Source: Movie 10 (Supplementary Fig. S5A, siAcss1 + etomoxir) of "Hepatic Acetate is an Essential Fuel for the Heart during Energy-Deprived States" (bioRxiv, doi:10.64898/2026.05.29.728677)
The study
The authors ask which circulating fuels heart muscle can use when nutrients are scarce, and test the role of acetate and of Acss1, the mitochondrial enzyme that turns acetate into acetyl-CoA, in cultured mouse heart cells, isolated hearts and living mice.

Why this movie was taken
It is one of a set comparing spontaneous beating of cultured cells with and without Acss1 knockdown, and with and without acetate. Cells are primary cardiomyocytes from newborn mice, treated with siRNA against Acss1, then kept for 24 h in glucose-free medium with 40 µM etomoxir (used to limit fatty acid use). The file name mentions no acetate, so this is probably the condition without it. Transmitted light on an inverted microscope, single panel, no fluorescent marker. The printed clock runs from 00:00:00 to 00:00:15, probably 15 s, over 126 frames. Scale bar 20 µm according to the figure legend.

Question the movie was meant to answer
Do these cells beat spontaneously under this condition and, if so, where in the field and how often?

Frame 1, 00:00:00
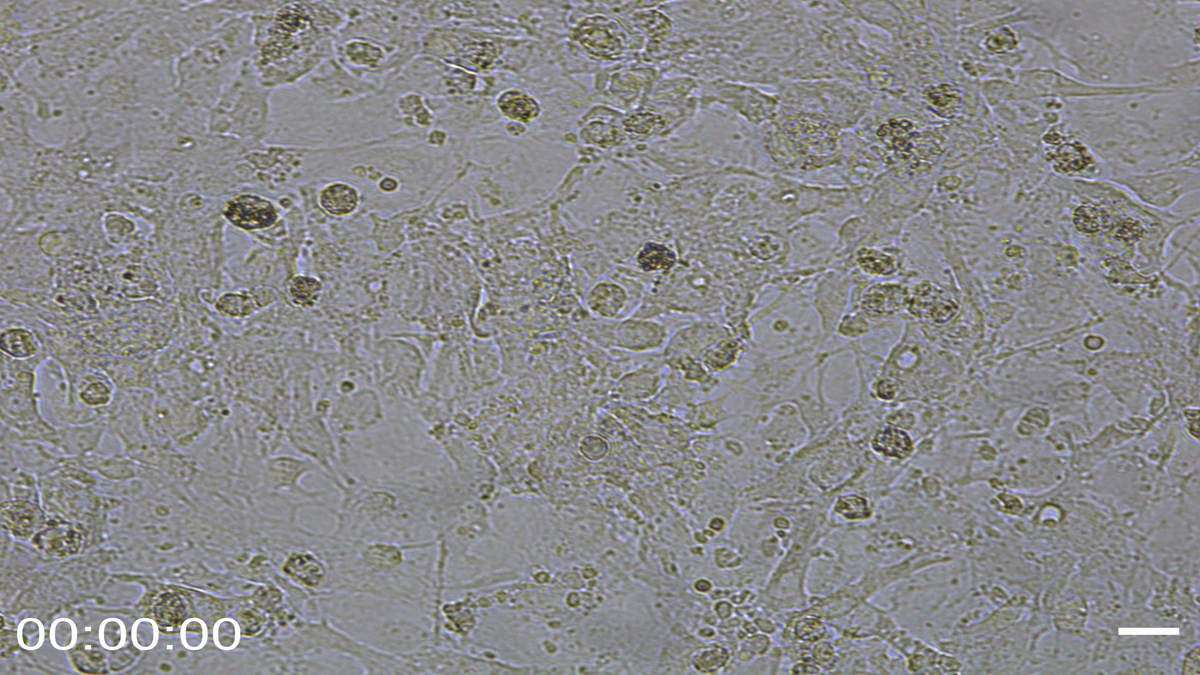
These are heart muscle cells from newborn mice, grown as a flat culture and pushed toward an energy limit. Such cells normally beat without a nerve: spontaneous depolarization opens calcium channels, the sarcoplasmic reticulum releases more calcium, and myosin pulls on actin until SERCA pumps the calcium back. Gap junctions can spread the beat between touching cells. Myosin, SERCA and the sodium pump all consume ATP, supplied largely by mitochondria burning acetyl-CoA. Here glucose is absent, etomoxir blocks CPT1 and so long-chain fatty acid entry into mitochondria, and Acss1 knockdown should limit acetyl-CoA production from acetate, which was probably not added anyway. Amino acids, if the medium contains them, and internal stores may be what remains. Beating thus serves as a readout of whether enough ATP is still made, though it also depends on excitability and cell contacts.

The culture looks stressed but not lost. Many cells remain spread and attached, some with granular cytoplasm, in a patchy layer with thin, smooth areas between them. Scattered over it are rounded, dark, granular cells and small fragments, probably dying or poorly attached cells. Without a marker, myocytes cannot be firmly told from fibroblasts, and one still frame cannot show whether any cell beats.

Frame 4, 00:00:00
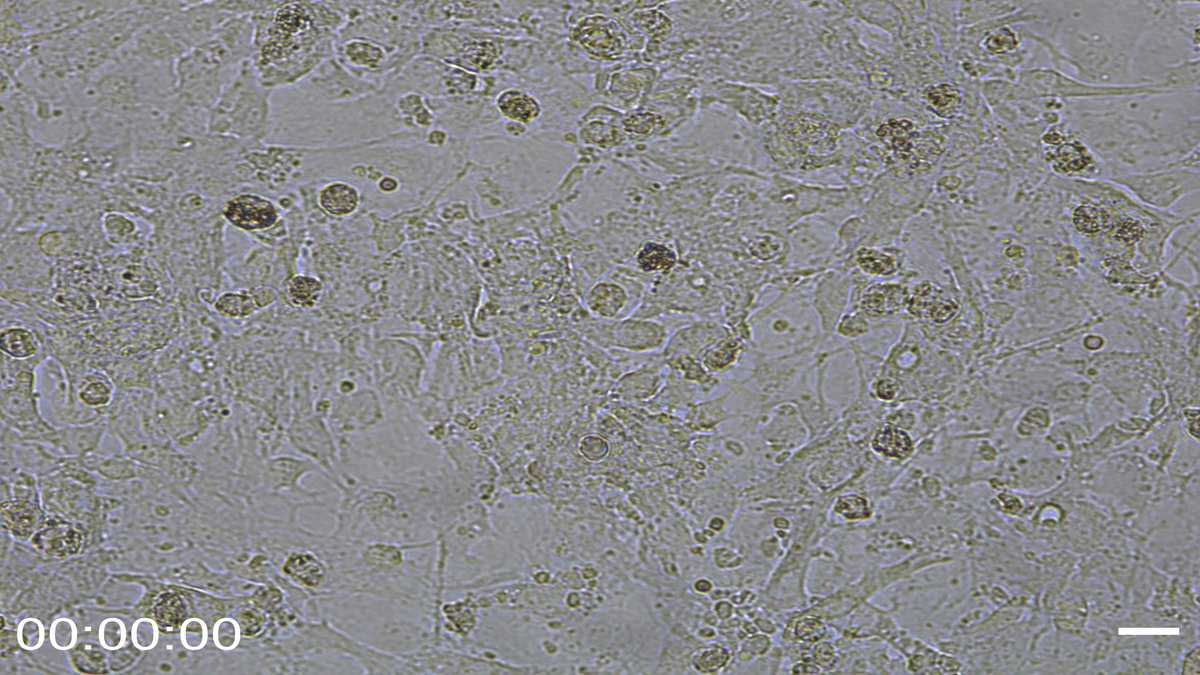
One granular heart cell, or a small group, in the central cluster shortens weakly and relaxes again within about 0.2 s, while the rest of the culture stays still. Its granules move toward one another by only about 0.1 µm over a patch some 15-20 µm wide, then return, and the thin sheets beside it are not visibly tugged.

So fast a shortening and return suits a myocyte: myosin briefly pulls on actin after a calcium release, then lets go as SERCA takes the calcium back. Fibroblasts and other non-muscle cells usually contract over seconds to minutes. The movement stays within the cluster, so no beat spreads through gap junctions across the layer. It could be a feeble beat of one poorly coupled cell or a local release of calcium from the sarcoplasmic reticulum; transmitted light cannot tell which. A movement this small is easily missed by eye, and pauses between beats can exceed a second, so this short interval does not yet give a rhythm.

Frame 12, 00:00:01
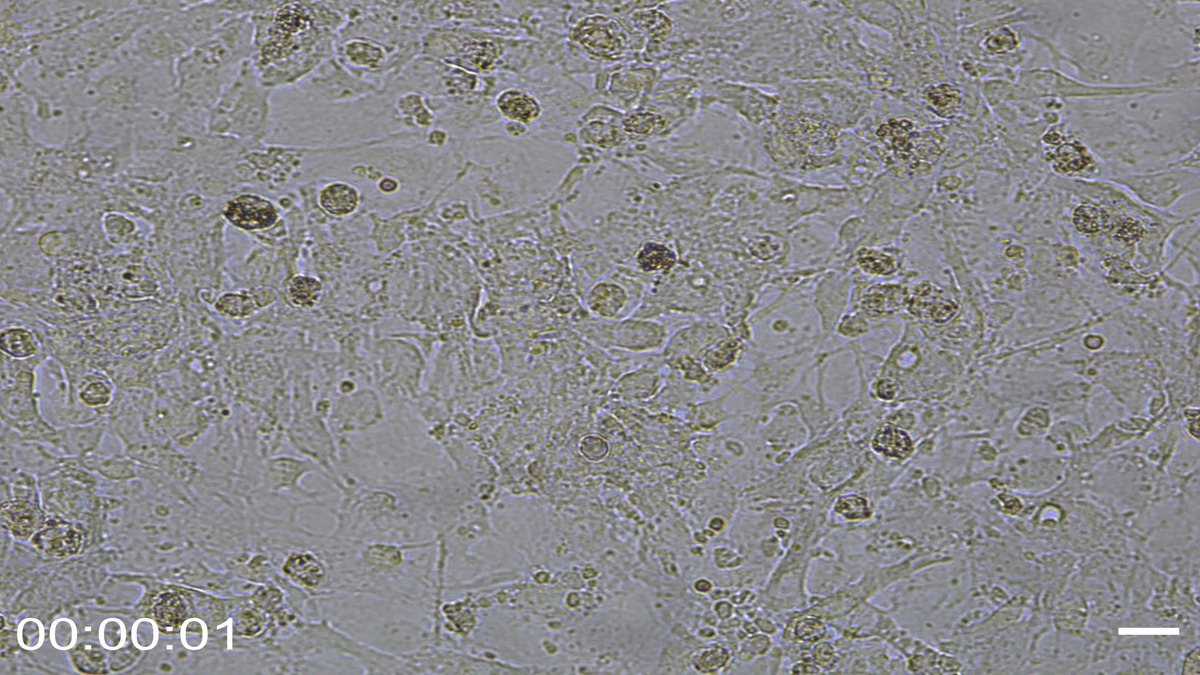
The heart cells show no further contraction for about a second. The central cluster that shortened at the start does not repeat, and the spread granular cells elsewhere, the thin processes between them and the rounded cells resting on the layer all hold their shape and spacing. At roughly eight frames per second, a twitch lasting a few tenths of a second should span two or more frames, so a strong beat in this interval would have shown.

A fast rhythm, at two or more beats per second, is now unlikely, and the first movement looks isolated. A slow rhythm, with pauses of a second or longer, remains possible. The still-attached cells show no sudden rounding or shrinkage either, so there is no sign of the sustained contracture that severe ATP loss can cause when myosin heads cannot detach from actin.

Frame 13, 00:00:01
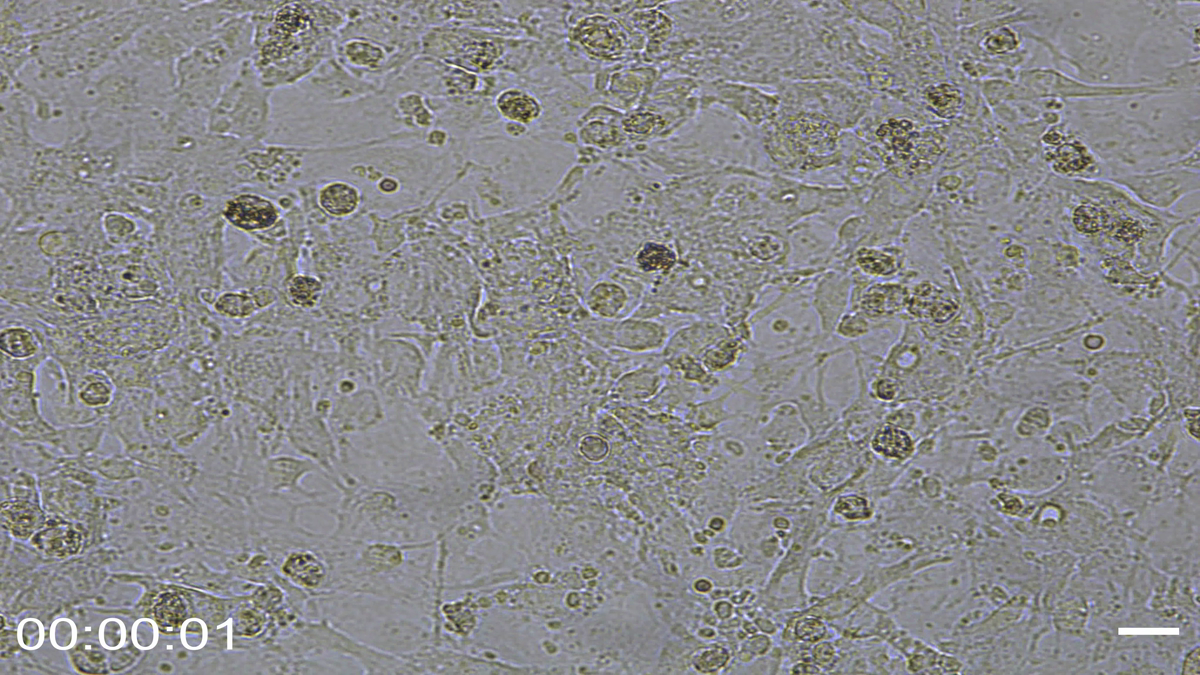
The heart cells remain at rest, still within the second that the clock labels 00:00:01. The granular cells bordering the smooth, thinly spread area keep their edges, and the fine processes crossing between them are neither pulled taut nor slackened. Because attached cells are mechanically linked, a strongly shortening myocyte would be expected to drag such a border or process and then release it, so this patch shows neither a local twitch nor passive tugging from a beating neighbour.

This adds only a little to the quiet already noted and still cannot exclude a slow rhythm. If it persists, two states need separating: myocytes that no longer fire, or myocytes that still fire but release too little calcium, or have too little ATP, to shorten visibly. Transmitted light cannot tell these apart; a calcium or voltage reporter would be needed.

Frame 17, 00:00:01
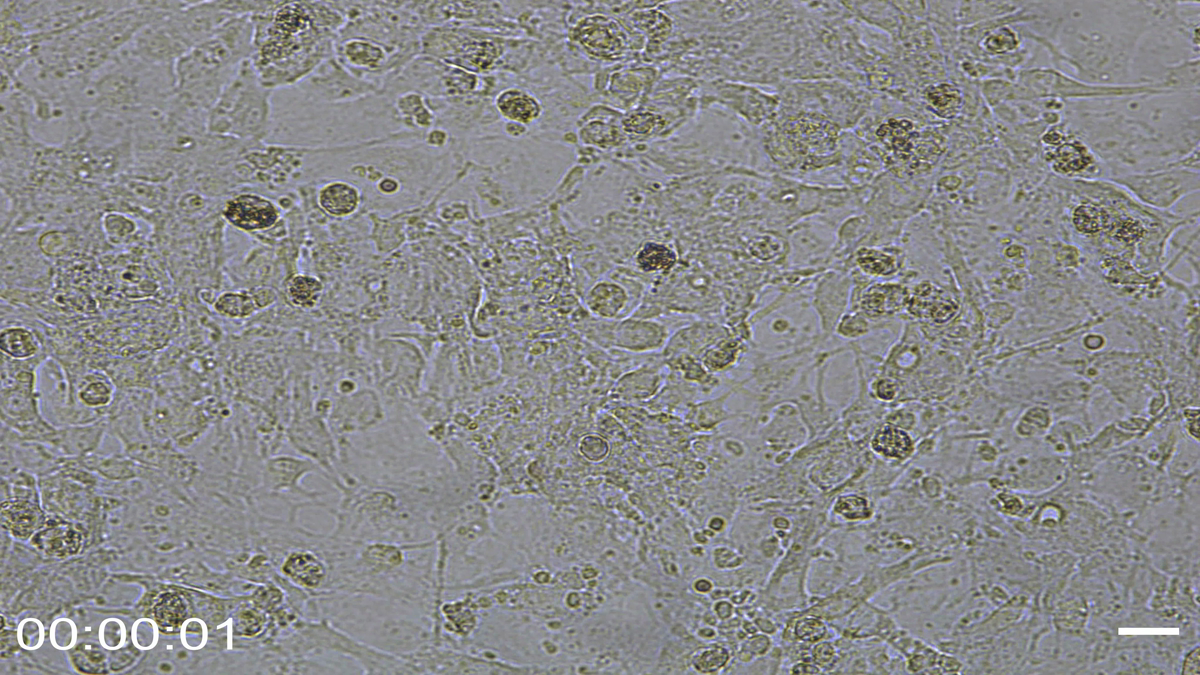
The heart cells stay at rest for about another half second, with no shortening and relaxation in the spread granular cells and no tug on the thin sheets and fine processes between them. Since the brief, weak movement of the central cluster, no cell has contracted for over one and a half seconds, so no shared beat as fast as about 40 per minute is running through this field.

The silence now covers every part of the layer. In a patchy culture, clusters without good gap-junction contact often keep their own rhythms, so separate pacemaking groups would probably not all pause together for this long. That favours rare, isolated activity over regular beating, although a single well-coupled sheet with a slow pacemaker could look the same. The cells keep their spread shape, so they are still attached and not in visible contracture, but this does not show how much ATP they have.

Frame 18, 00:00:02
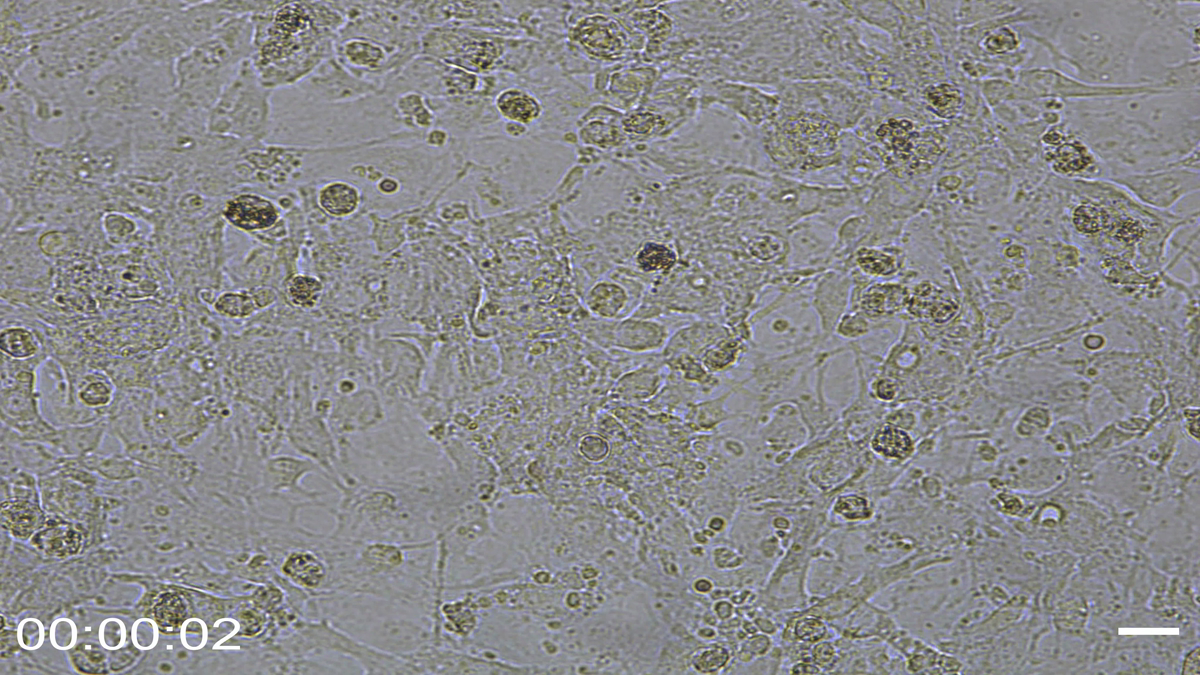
The heart cells still show no new contraction as the clock reaches 00:00:02. The granular cells around the smooth, thinly spread area, and the tapering process that crosses it, keep the same length and position, so no myocyte there is held in a shortened state and no neighbour is pulling on it. The rounded, dark cells on the layer also stay in place. A contraction spreading through the sheet would probably have rocked them, so they give an independent sign that the layer beneath is still.

The evidence so far favours rare, local activity without a shared beat. It does not show whether low ATP, lost pacemaker activity or too few living myocytes is the reason.

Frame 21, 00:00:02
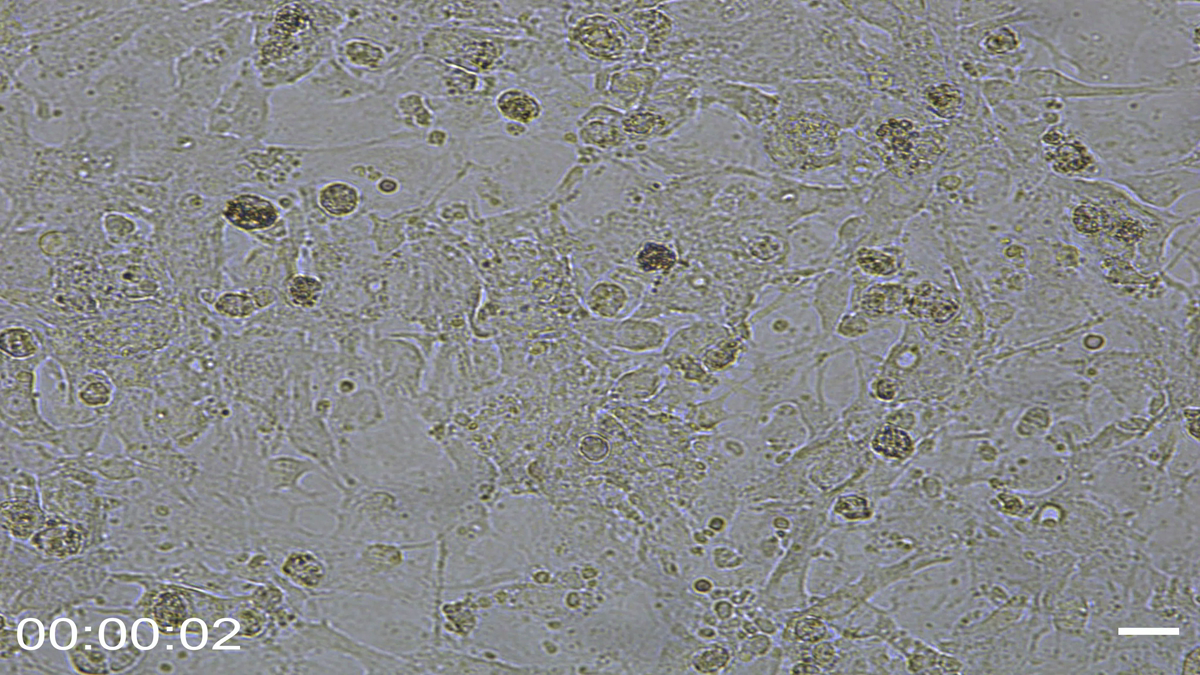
The heart cells stay at rest for roughly another third of a second. In the granular cluster at the centre of the layer, the curved cell border and the fine processes reaching across the neighbouring thin sheets keep their position and curvature, and the rounded cells on top are not rocked. A twitch lasting a few tenths of a second could hardly have slipped between frames here.

Granular texture alone does not prove that a cell is a myocyte, but the brief shortening seen in the central cluster at the start favours it for that group. Its stillness now, after it relaxed, suggests that it had enough ATP to release myosin from actin and lower its calcium at that moment. Whether its membrane fires action potentials remains open. For the other spread cells, stillness and shape alone cannot separate relaxed myocytes from energy-depleted ones or from fibroblasts.

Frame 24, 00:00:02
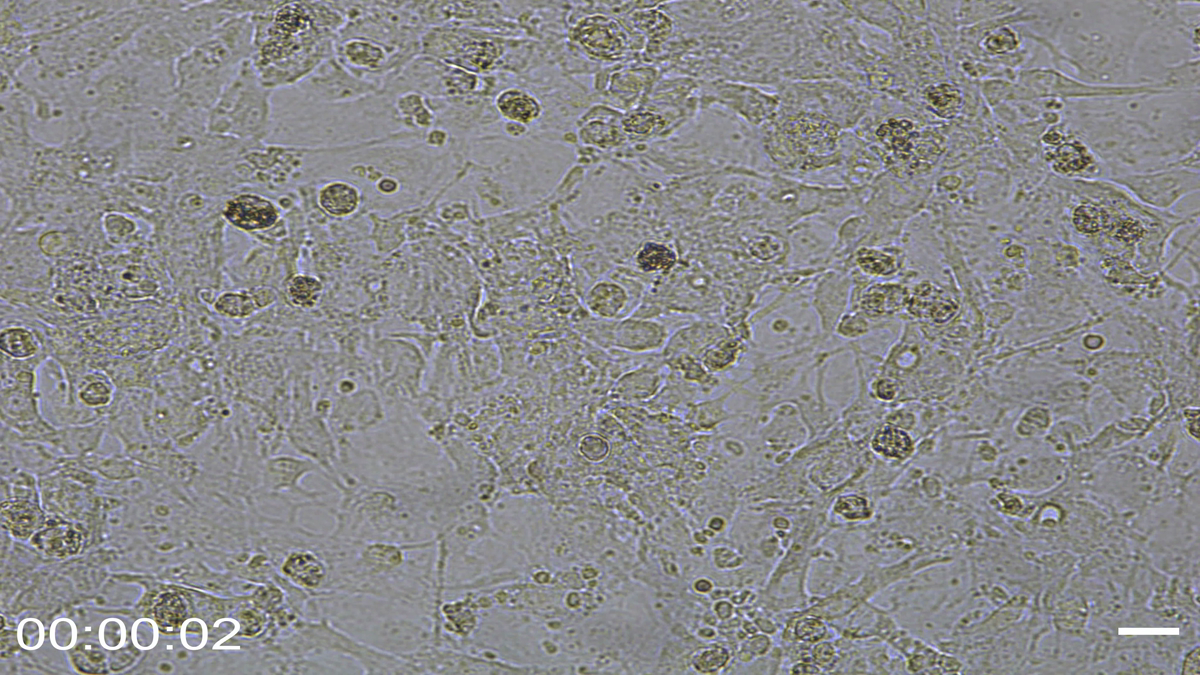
A broad granular heart cell beside the rounded cells at the edge of the field now contracts locally, and the contraction travels through it. Its granules are drawn toward one point, by about 0.15 µm, and that point moves along the cell over the next frames while the part behind it relaxes. The rest of the layer, including the cells around the smooth, thin area, shows no strong movement.

A shortened zone that creeps along one cell is what a calcium wave would produce: calcium released at one site of the sarcoplasmic reticulum triggers the next, and the sarcomeres shorten as it passes. A propagated action potential would instead be expected to shorten the whole cell almost together. The movie reports movement, not calcium, so the wave is an inference. It implies that this cell still has stored calcium, working myofilaments and some ATP, yet it recruits no neighbours and makes no beat of the layer.

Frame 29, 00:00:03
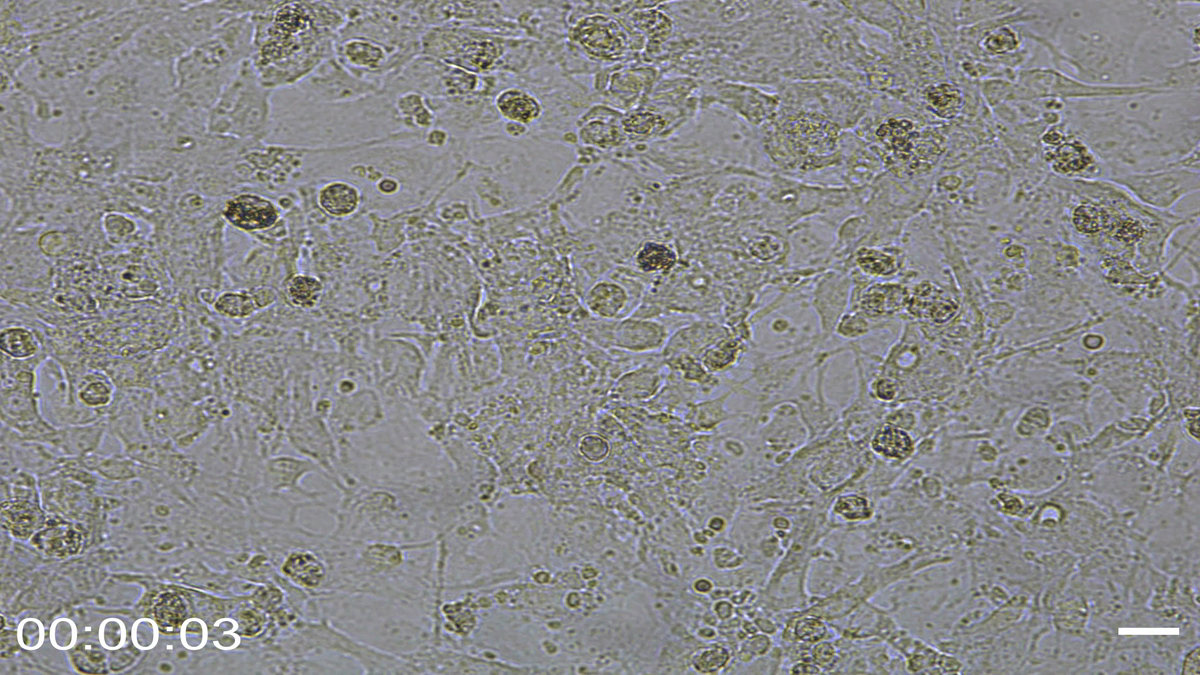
The travelling contraction in the granular edge cell dies out about 0.1 s into this interval, and the heart cells then rest for the remaining half second. Over its whole course the contracting zone covered roughly 20-30 µm in about 0.4 s, some 50-80 µm/s, and the cell returned to its resting length. Ventricular myocytes carry calcium waves at about 50-100 µm/s (PMC13754233), so the speed supports a wave of calcium release in one cell. Such waves often mean an overfilled or leaky sarcoplasmic reticulum, which slowed pumps or sodium overload could cause; that link is a guess here.

No cell outside this one joined in. In other cultures, newborn heart cells often beat about once a second or faster, so the absence of a shared beat would be unusual for a healthy, coupled layer. Weak local activity fits cells short of usable fuel, but poor coupling would look similar. Nor can this movie alone tie the state to Acss1 loss: glucose withdrawal and etomoxir could be enough.

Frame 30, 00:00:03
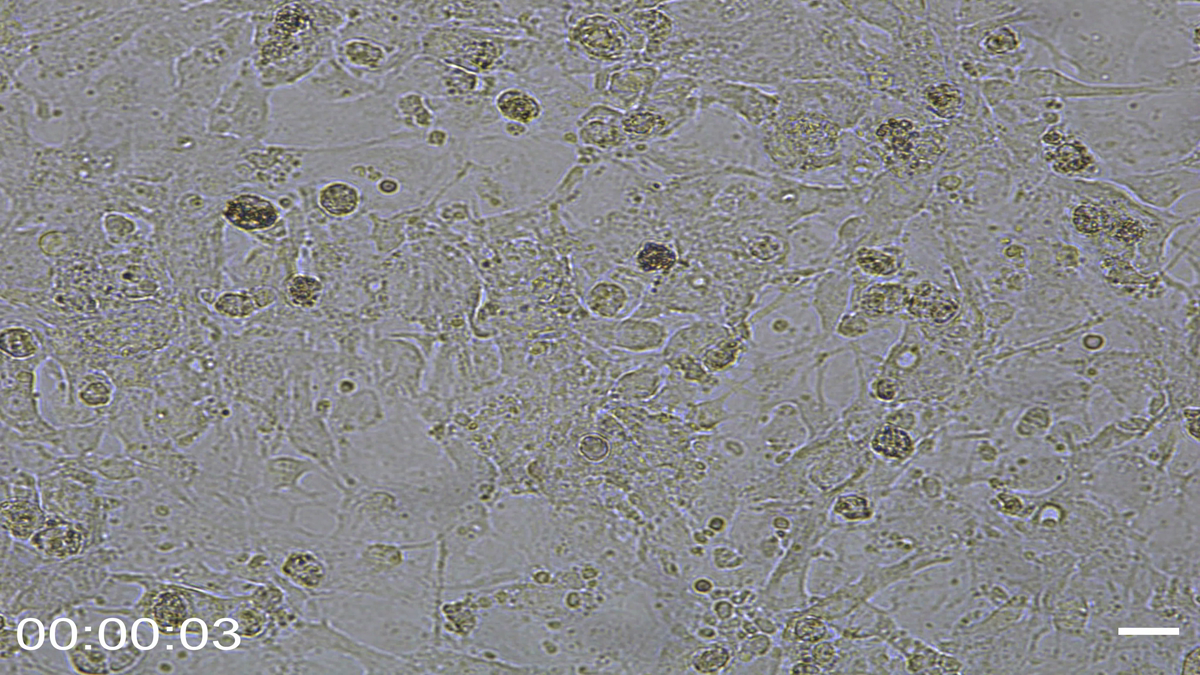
The heart cells are still at rest later within the same clock second. In the broad granular sheet around the dark, rounded cells, neither the curved cell border nor the branched process beside it shortens or is pulled, and the rounded cells keep their spacing.

Faint parallel lines run through the flattened cells of this sheet and hold their spacing too. They could be myofibrils, whose sarcomeres would draw together in a beat, or stress fibres of fibroblasts, which hold steady tension and do not twitch. Transmitted light at this scale cannot decide. This matters because a sheet made mostly of fibroblasts would stay still however much fuel its few myocytes had. The stillness therefore adds a little to the case for rare or absent beating, but does not strengthen low ATP as its cause.

